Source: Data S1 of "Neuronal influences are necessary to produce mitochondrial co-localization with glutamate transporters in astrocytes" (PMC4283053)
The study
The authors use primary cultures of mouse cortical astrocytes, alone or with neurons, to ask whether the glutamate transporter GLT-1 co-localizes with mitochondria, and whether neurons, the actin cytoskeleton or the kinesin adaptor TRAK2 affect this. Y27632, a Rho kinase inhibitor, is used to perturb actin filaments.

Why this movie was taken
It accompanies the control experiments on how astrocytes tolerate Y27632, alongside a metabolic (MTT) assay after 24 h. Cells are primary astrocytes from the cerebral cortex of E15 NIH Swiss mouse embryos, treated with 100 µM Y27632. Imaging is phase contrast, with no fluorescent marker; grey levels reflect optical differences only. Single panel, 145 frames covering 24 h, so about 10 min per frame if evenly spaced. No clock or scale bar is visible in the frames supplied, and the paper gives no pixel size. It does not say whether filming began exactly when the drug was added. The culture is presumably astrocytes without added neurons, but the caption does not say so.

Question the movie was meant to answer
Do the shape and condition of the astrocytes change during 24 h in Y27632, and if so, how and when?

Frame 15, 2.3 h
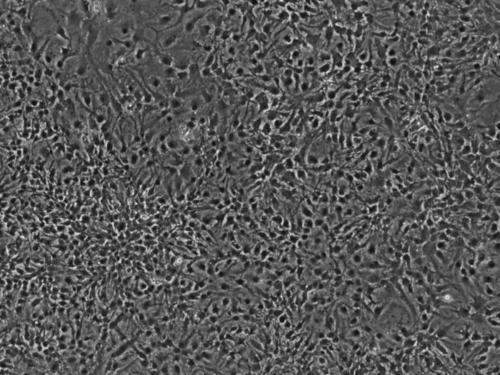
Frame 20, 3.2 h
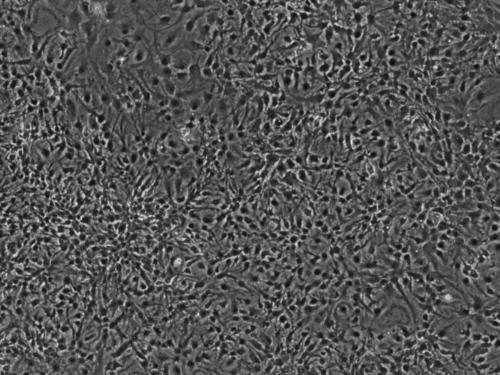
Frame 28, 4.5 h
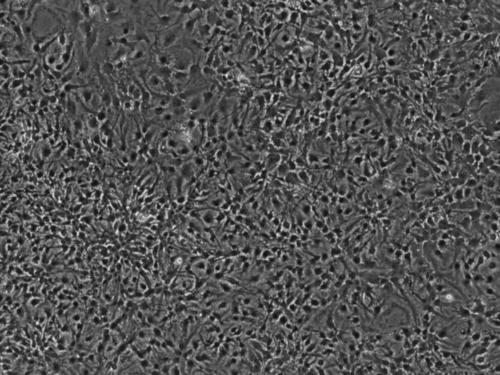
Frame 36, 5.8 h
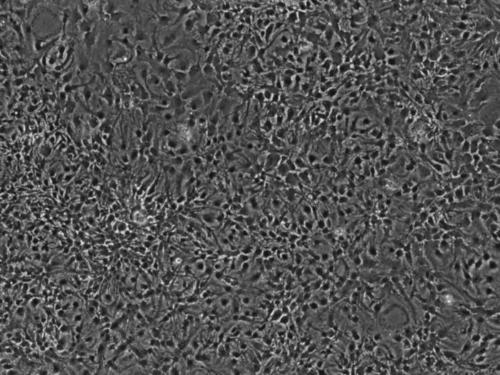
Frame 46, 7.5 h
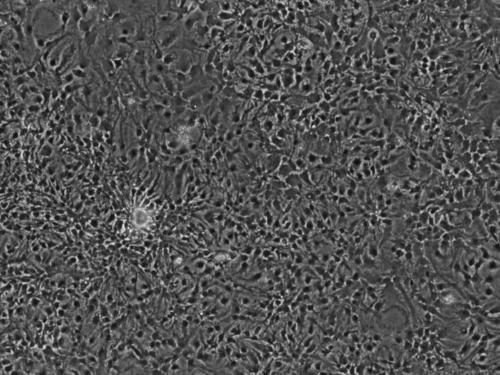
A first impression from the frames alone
A radial cell pattern comes before the mound and outlives it by about 16 h. Seen: bright slender cells on the side toward the sparse patch already point to this site at about 2.0-3.3 h, before clear brightening. After collapse, a small pale granular centre with converging cells remains near the same place, for example at 12.3, 16.3, 18.5, 22.5 and 24.0 h, perhaps shifted by about one cell width. Known: in other elongated-cell sheets, aster-like defects of alignment can be preferred sites of cell accumulation and mounding. Inference: the pattern may set where the mound forms instead of resulting from it. A persistent adhesive spot, buried debris or one anchored cell could also organise it.

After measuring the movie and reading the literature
One-sided cell fan, not aster, flanks mound
In one crowded patch of drug-treated astrocytes, a one-sided fan of slender cells borders the spot where a single bright mound builds for hours and vanishes within 20 minutes, and the fan lasts to the end of the film, but it is not shown to be a true aster or to decide where mounds form.

The tests that the claim needed went against it. Ten onsets of bright patches lay no nearer radial sites or positive defects than chance; no close-in aster or stable +1 defect preceded the mound. An untreated control, actin and nuclear staining, or a second time lapse are not available, so cause cannot be tested.

What is seen, in one mound of one movie: in a crowded region of astrocytes in 100 uM Y27632 a bright raised body grows and vanishes between 7.7 and 8.0 h. Slender cells point at it from the north and north-west only; south and east show no radial order. Measured against the best direction at every other place, this fan is in the top few per cent from about frame 16, with a dip at frames 26-28, through to 24 h. So persistence is confirmed. It is less remarkable than it looks, because orientation is long-lived across the whole sheet, and the pale spot left behind lies about one cell spacing from the mound centre.

Precedence is the weak part. The site already outshines 99% of the field at 1.8 h, and the close-in fan becomes exceptional only later. A broader order (25-70 px) does come first, at the 98.5th percentile in frames 1-4, but fades to 88-92 just as the mound starts.

Motion adds what stills could not show. Cells drift inward at the site in the first 1.3 h, nearly stop, drift inward again at 6-7.6 h, and move outward in the one step when the mound goes. Two methods agree and it holds outside the bright ring. This was seen in 1 of 10 patches, so it describes this mound, not mounds in general; group tests gave only p 0.035 and 0.108 for inflow before loss and no excess recoil.

I favour, at about 45%, a crowded and loosely radial patch that pulled together and let go, with the fan as its stretched edge. Force, detachment and any role for the drug are inferred; site density was high at first but only 73rd percentile later. Smooth muscle sheets do something similar on a larger scale, and build-up at alignment defects is known in other cells. The source paper uses the movie only to show lack of toxicity; its supplement and the two Y27632 figures show nothing of this. Low interest unless repeated with nuclei labelled, filmed from before the drug, with and without it.

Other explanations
(1) A pre-existing aster or defect sets the mound site (first reader). Needed tests run: aster before 4 h, defect charge, patch onsets against chance. All failed or were neutral: no close-in aster, no stable +1; 10 onsets (mound included) not nearer radial sites (full p 0.31, fan p 0.28, broad p 0.41), nor + defects (p 0.51, 0.67, 0.06 at three smoothings); nearer NEGATIVE defects at one smoothing (p 0.017; others 0.34, 0.28; six tests). For: broad order at frames 1-4. Broad order is weakest as the mound starts. About 12%.
(2) A lasting adhesive spot, debris or anchored cell holds the fan. For: pale spot fixed within about 2 px from frame 50. Against: 16 px off the mound; not resolved beforehand. Needs staining; cannot be run. About 15%.
(3) The mound pulls the cells into the fan. For: fan becomes exceptional only after brightening starts. Against: moderate fan (83-91%) and inflow from the first frames; fan outlives the mound by 16 h. About 13%.
(4) Chance association at a site picked after seeing the mound; only some 10-17 independent broad maxima in the field. About 15%.

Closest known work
Nearest opened: PMC10008632 (passages): smooth muscle sheets above a critical density contract, open holes, tear off and round into clusters with radial cells at the rim; blebbistatin slows or blocks this. Same: crowded sheet gathers into a raised body with radial rim. Differs: holes first, lasting clusters over days, many events, no ROCK inhibitor. PMC10019763 (passages): C2C12 and RPE1 cells accumulate and bilayer at stationary +1/2 defects; cites neural progenitor mounds (Kawaguchi 2017, not opened). Differs: defect link measured there, absent here. PMC10372565 (passages): fibroblasts denser at imposed +1 defects; states that mounds grow at +1 and layers at +1/2 defects in other cells. PMC4335181 (passages): Y27632 or fasudil stellate astrocytes, clusters on scaffolds; no time-lapse mound. PMC7612693 could not be opened. PMC11459176 and PMC12247727: keyword look only, nothing on astrocyte mounds. Left as new: one transient astrocyte mound under Y27632 with a fan that outlasts it.

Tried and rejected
First full-circle scores were insensitive to the visible sunburst at coarse scale, so a best-of-8 fan score was used. Line-convergence fit ran to the search edge and wandered; not used. Patch onsets against radial sites and defects: no excess, except negative defects at one smoothing. Pull and recoil as a general rule: 1 of 10 patches. Alignment with the density gradient over the field: weak, 0.02-0.06. First block matching crashed, rerun. Drift and repeated frames excluded.

